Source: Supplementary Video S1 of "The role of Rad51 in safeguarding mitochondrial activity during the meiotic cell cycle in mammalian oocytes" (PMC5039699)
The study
The authors inject double-stranded RNA (dsRNA) against Rad51, a DNA-repair recombinase, into immature mouse oocytes at the germinal vesicle stage (arrested in prophase I of meiosis), let them mature in culture, and test what Rad51 does during meiotic maturation.

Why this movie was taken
It is the injection control, to be compared with a separate movie of Rad51 dsRNA-injected oocytes. The oocytes come from three-week-old ICR females primed with PMSG; their cumulus cells were removed and GFP dsRNA was injected into the cytoplasm. In the maturation protocol, injected oocytes are held in IBMX for 8 h, then cultured in plain M16 medium for 16 h at 37 °C in 5% CO2; the paper does not say exactly when in this protocol filming starts. Transmitted light, no fluorescent marker, one field with about two dozen oocytes, filmed in the incubator. One image every 5 min for 16 h (192 frames). No clock or scale bar is printed.

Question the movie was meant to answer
How do control-injected oocytes change in appearance during in vitro maturation, when do changes happen, and how much do individual oocytes differ?

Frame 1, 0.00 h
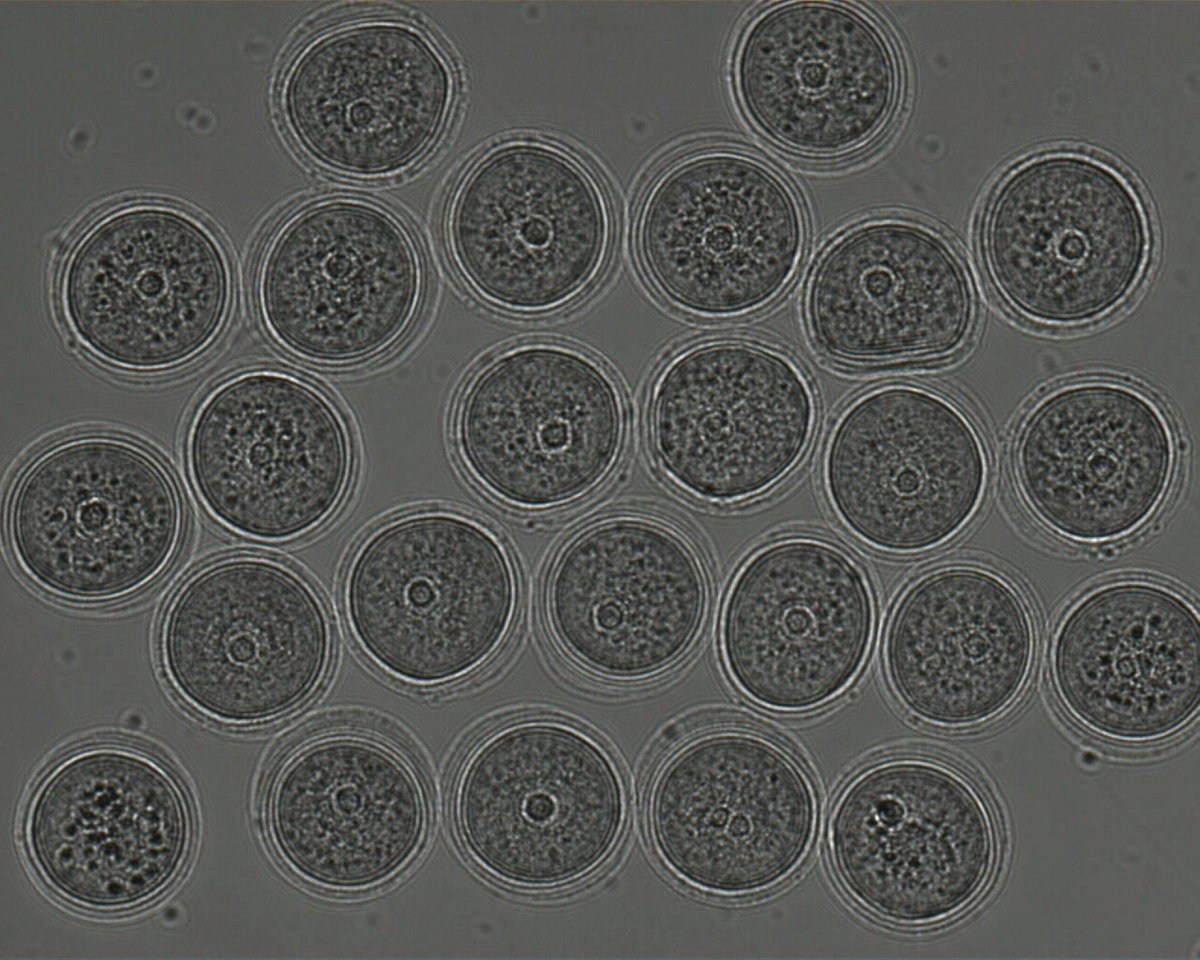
These are fully grown mouse oocytes, each enclosed by its zona pellucida and stripped of the cumulus cells that helped hold it in prophase I. In the ovary, high cAMP keeps CDK1–cyclin B inactive; IBMX does the same in culture by blocking phosphodiesterase. Once it is washed out, cAMP falls and CDK1 activates. The germinal vesicle (GV, the large nucleus) then breaks down, a spindle assembles and migrates to the cortex, and an asymmetric division expels a small first polar body before the egg arrests at metaphase II. GFP dsRNA has no endogenous target, so this movie should give the baseline timing and spread of these steps after injection, against which Rad51 depletion can be judged.

Nearly all of the 25 oocytes are still in prophase arrest: a round, sharply outlined nucleolus is visible inside, central in some and off-centre in others, and it persists only while the GV is intact. One bottom-row oocyte has two smaller nucleoli side by side, and in the lower-left one coarse dark granules hide any nucleolus. No polar body is evident, and the cytoplasm nearly fills each zona. The cells already differ: some have fine, even cytoplasm, others coarse dark granules or clumps. Near-uniform arrest suggests that filming began around IBMX release, though the frame alone cannot prove it.

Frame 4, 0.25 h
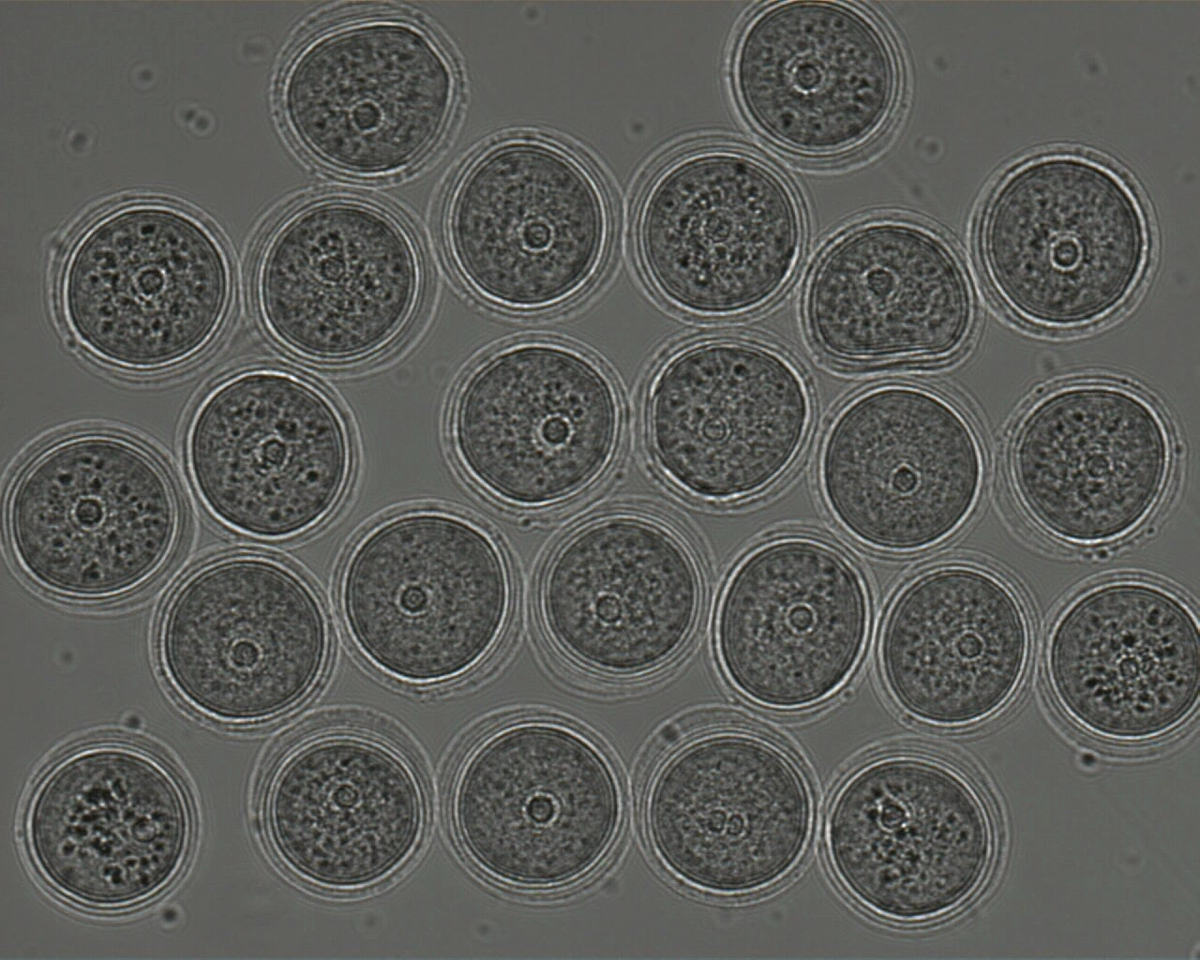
The oocytes are still in prophase arrest, with a nucleolus visible in nearly every cell and no polar bodies. If IBMX was washed out just before filming, this is the expected lag: cAMP and PKA activity must fall before CDC25B can outweigh WEE1B and push CDK1 past the threshold for GV breakdown, which in mouse oocytes usually takes about one to two hours. The coarsely granular oocyte at the lower left now shows a clear nucleolus, so overlying granules had probably hidden it. One bottom-row oocyte keeps two adjacent nucleoli, probably within one GV.

The cytoplasm is being stirred vigorously. Within every oocyte the granule pattern changes almost completely from one five-minute image to the next, and the nucleoli shift with it. In other work, actin-coated vesicles keep the prophase cytoplasm in such active motion, which helps centre the nucleus (PMC7054987); actin itself is not visible here, and small focal changes may add to the apparent motion.

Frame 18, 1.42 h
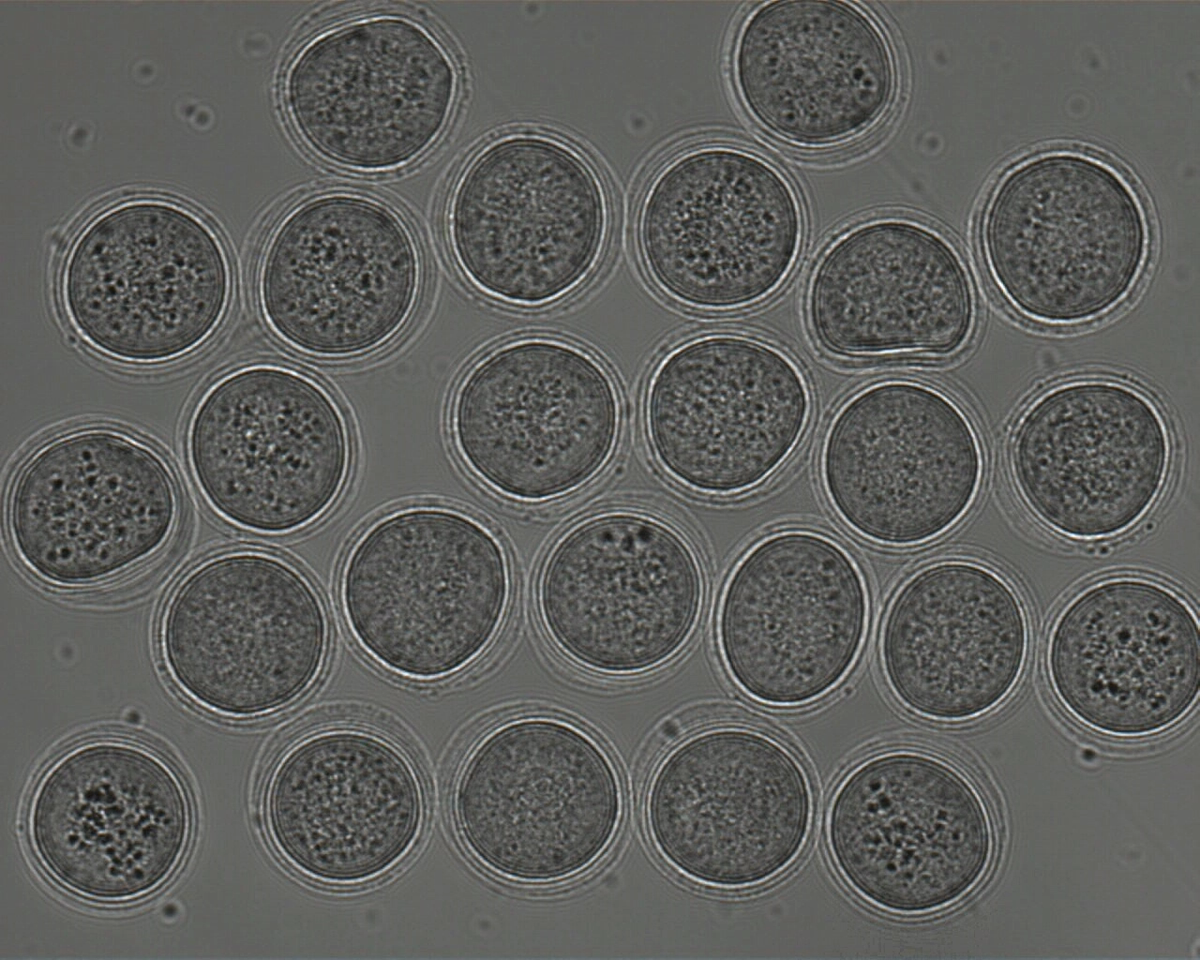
The oocytes leave prophase arrest. Nucleoli are still present in nearly every cell at 0.42 h; a first group loses them by 0.50 h, most have by about 0.6 h, and the last, in a bottom-row oocyte, fades by 0.84 h. None returns. This is the expected sign of GV breakdown: active CDK1 disassembles the lamina and nuclear pores, the nucleolus disperses, and condensing chromosomes meet the cytoplasm, where a spindle, invisible here, can begin to form. The oocyte with two nucleoli shows one larger nucleolus from 0.34 h, probably after fusion, and loses it by 0.50 h.

Cells lose nucleoli one by one while neighbours keep theirs, so a focal shift is not the cause; the spread of about 20 minutes probably reflects alignment by IBMX. Coming so early, it suggests that filming began some time after washout.

The cytoplasm also calms. Granules that rearranged almost completely every five minutes largely hold their places by about 1 h, and cells that break down earlier tend to calm earlier. Elsewhere, actin-positive vesicles fall from about 500 to 200 just after breakdown (PMC7054987), which could explain this.

Later, one central oocyte gathers dark granules toward one side, and the leftmost oocyte flattens and partly withdraws from its zona.

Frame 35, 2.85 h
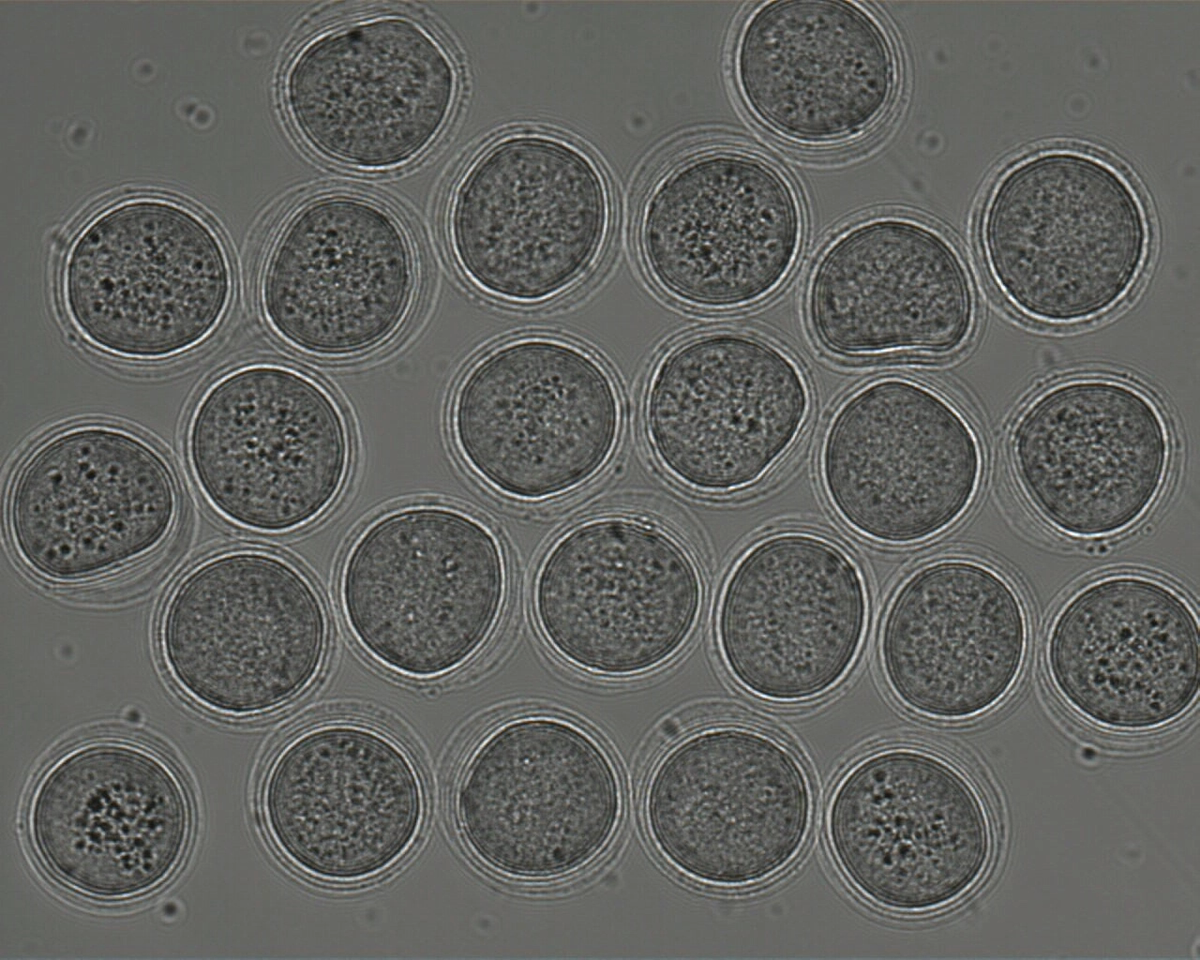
The oocytes are probably in prometaphase I, building spindles and attaching chromosomes before anaphase is permitted. No nucleolus has reappeared in any cell, which supports GV breakdown rather than a passing focal change. No polar body is visible, as expected: in mouse oocytes a bipolar spindle takes about three to four hours to assemble after breakdown (PMC6168559), because microtubules organise slowly from acentriolar centres while the checkpoint restrains APC/C.

The cytoplasm is still reorganising, but slowly and unevenly between cells. In the central oocyte, the dark granules continue toward the cortex and reach it by about 2.35 h; at about the same time small bodies appear just outside the membrane there. They are too small and too early for a polar body, and may be shed cytoplasmic fragments or a local bleb. In several coarse-grained oocytes, including the lower-left one, granules remain concentrated inward; motor-driven gathering of organelles around the spindle could contribute, but the spindle itself is unseen. The leftmost oocyte flattens further from its zona, perhaps through cortical tension, while many neighbours barely change.

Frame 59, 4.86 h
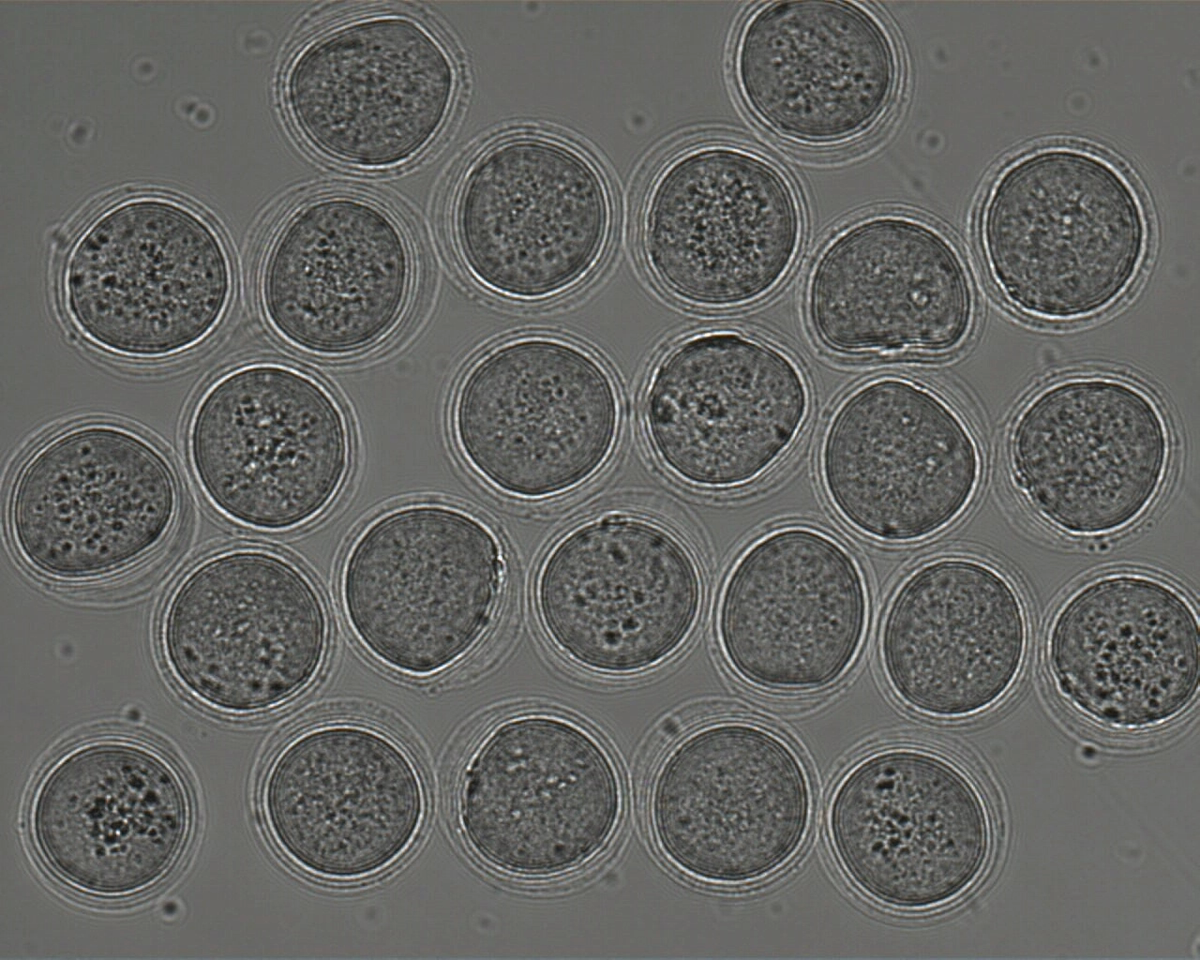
The oocytes are probably still in meiosis I, with spindle assembly or migration under way. About four hours after the nucleoli vanished, none shows a convincing polar body, consistent with the slow mouse programme; elsewhere the spindle moves to the cortex four to seven hours after breakdown (PMC6168559).

What changes most is the cortex. Several oocytes develop small, irregular protrusions at one patch of membrane: along the indented side of one from about 3.85 h, and on the flank of the oocyte left of the central one from about 4.5 h. In other work, thickening cortical actin and falling cortical tension accompany spindle migration (PMC7125192), so local blebbing is plausible, but these patches cannot be taken to mark the spindle. Minor membrane shedding is an alternative.

Organelles also keep regrouping. The central oocyte's granules coarsen beneath the cortex, then spread back inward by 4.86 h, so their earlier cortical move was not lasting. In the oocyte just above, an inner clump grows until 3.85 h, then disperses as another appears peripherally. The lower-left oocyte's coarse clump drifts off-centre. The leftmost oocyte keeps its flattened side, which is only beginning to fill out. Other cells change little.

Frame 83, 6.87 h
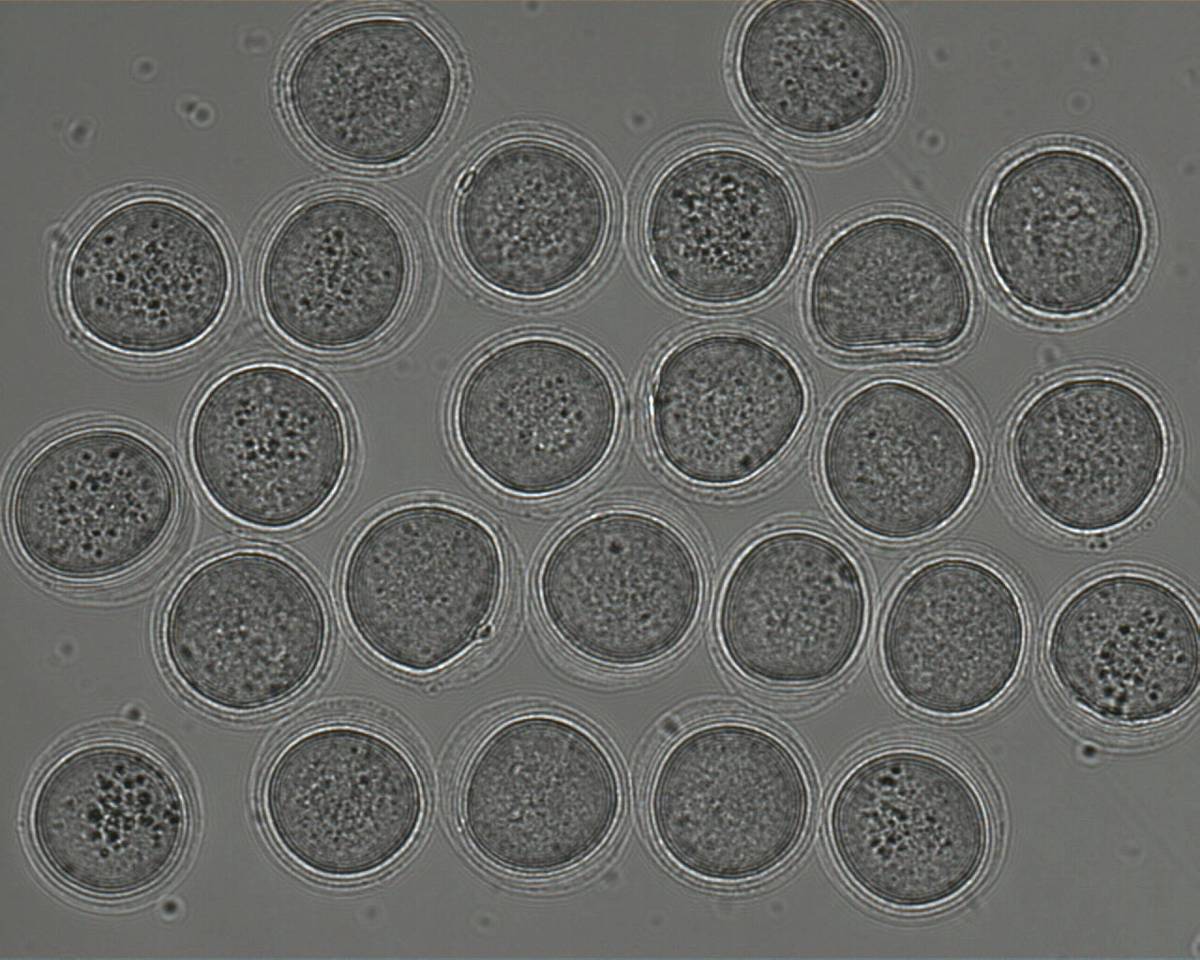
The oocytes are probably still in meiosis I, though the most advanced may be close to anaphase. More than six hours after the nucleoli vanished, none shows a convincing polar body; elsewhere in mouse, anaphase and polar body extrusion came seven to nine hours after GV breakdown (PMC6168559). One upper oocyte has a small vesicle beside its membrane, distinct by 6.53 h, but it looks too small and is more likely a bleb or fragment.

The cortical protrusions are mostly transient. They fade from the indented oocyte and the central one by 6.87 h, while those left of the central cell shrink to a small cluster lower on its flank. Local actomyosin contraction and relaxation could explain this; the fading weakens my suggested link to spindle migration. The leftmost oocyte fills out its flattened side between about 5 and 6 h, so that withdrawal was reversible too.

Organelle clustering is also reversible. The central oocyte's coarse granules largely disperse, leaving finer cytoplasm, while its right-hand neighbour gathers granules beneath its cortex after 6.2 h. The lower-left oocyte stays coarsely clumped, with the clump off-centre. Such asynchrony suggests cell-specific cytoskeletal transport rather than a shared meiotic transition, although granules leaving focus may contribute.

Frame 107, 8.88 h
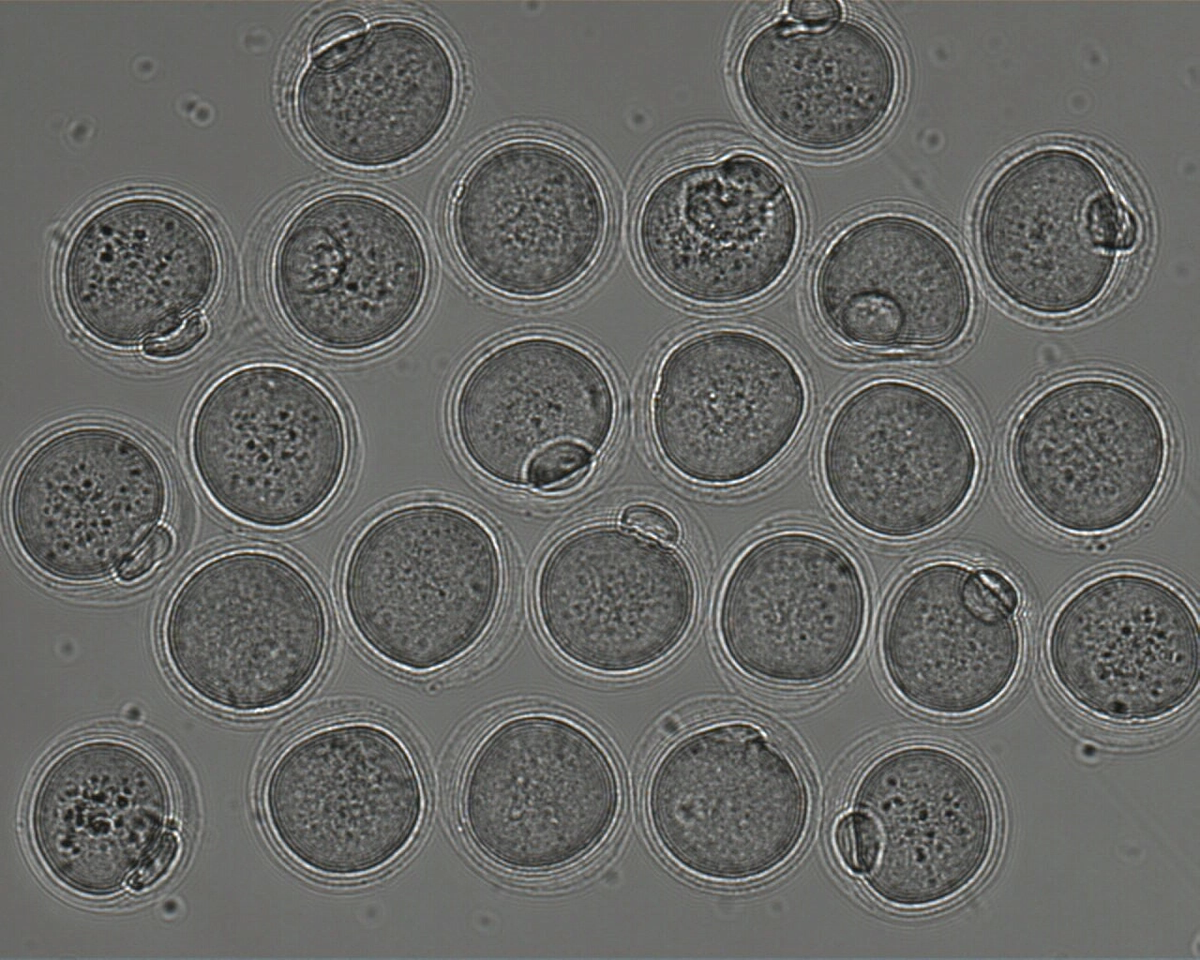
The oocytes are now completing meiosis I. The first two bud a polar body at about 7.0 h, four have one by 7.20 h, and by 8.88 h about 14 of 25 have one formed or emerging. The earliest come about 6.5 h after the nucleoli vanished, so division is spread over more than 1.5 h and is far less synchronous than GV breakdown. Once the spindle checkpoint is satisfied, APC/C-Cdc20 destroys securin and cyclin B, separase cleaves arm cohesin, and an actomyosin ring pinches off the cortex over the off-centre spindle; none of these is visible here.

Extrusion is quick: the last bottom-row oocyte goes from bulge to distinct body in about 15 minutes. Each dividing cell's granules are thrown into new positions as it protrudes, then settle over about an hour. Elsewhere, falling CDK1 activity triggers a burst of cytoplasmic actin assembly at this moment (PMC6168559), a plausible cause.

Some bodies then shift around their oocyte, probably as the egg turns inside its zona. Coarsely granular oocytes divide too. The lower-left one buds on the side its clump had moved to, but granule position does not forecast the site across the group. One undivided bottom-row oocyte also begins to churn from about 7.5 h and its outline gains a shoulder by 8.7 h, without a body.

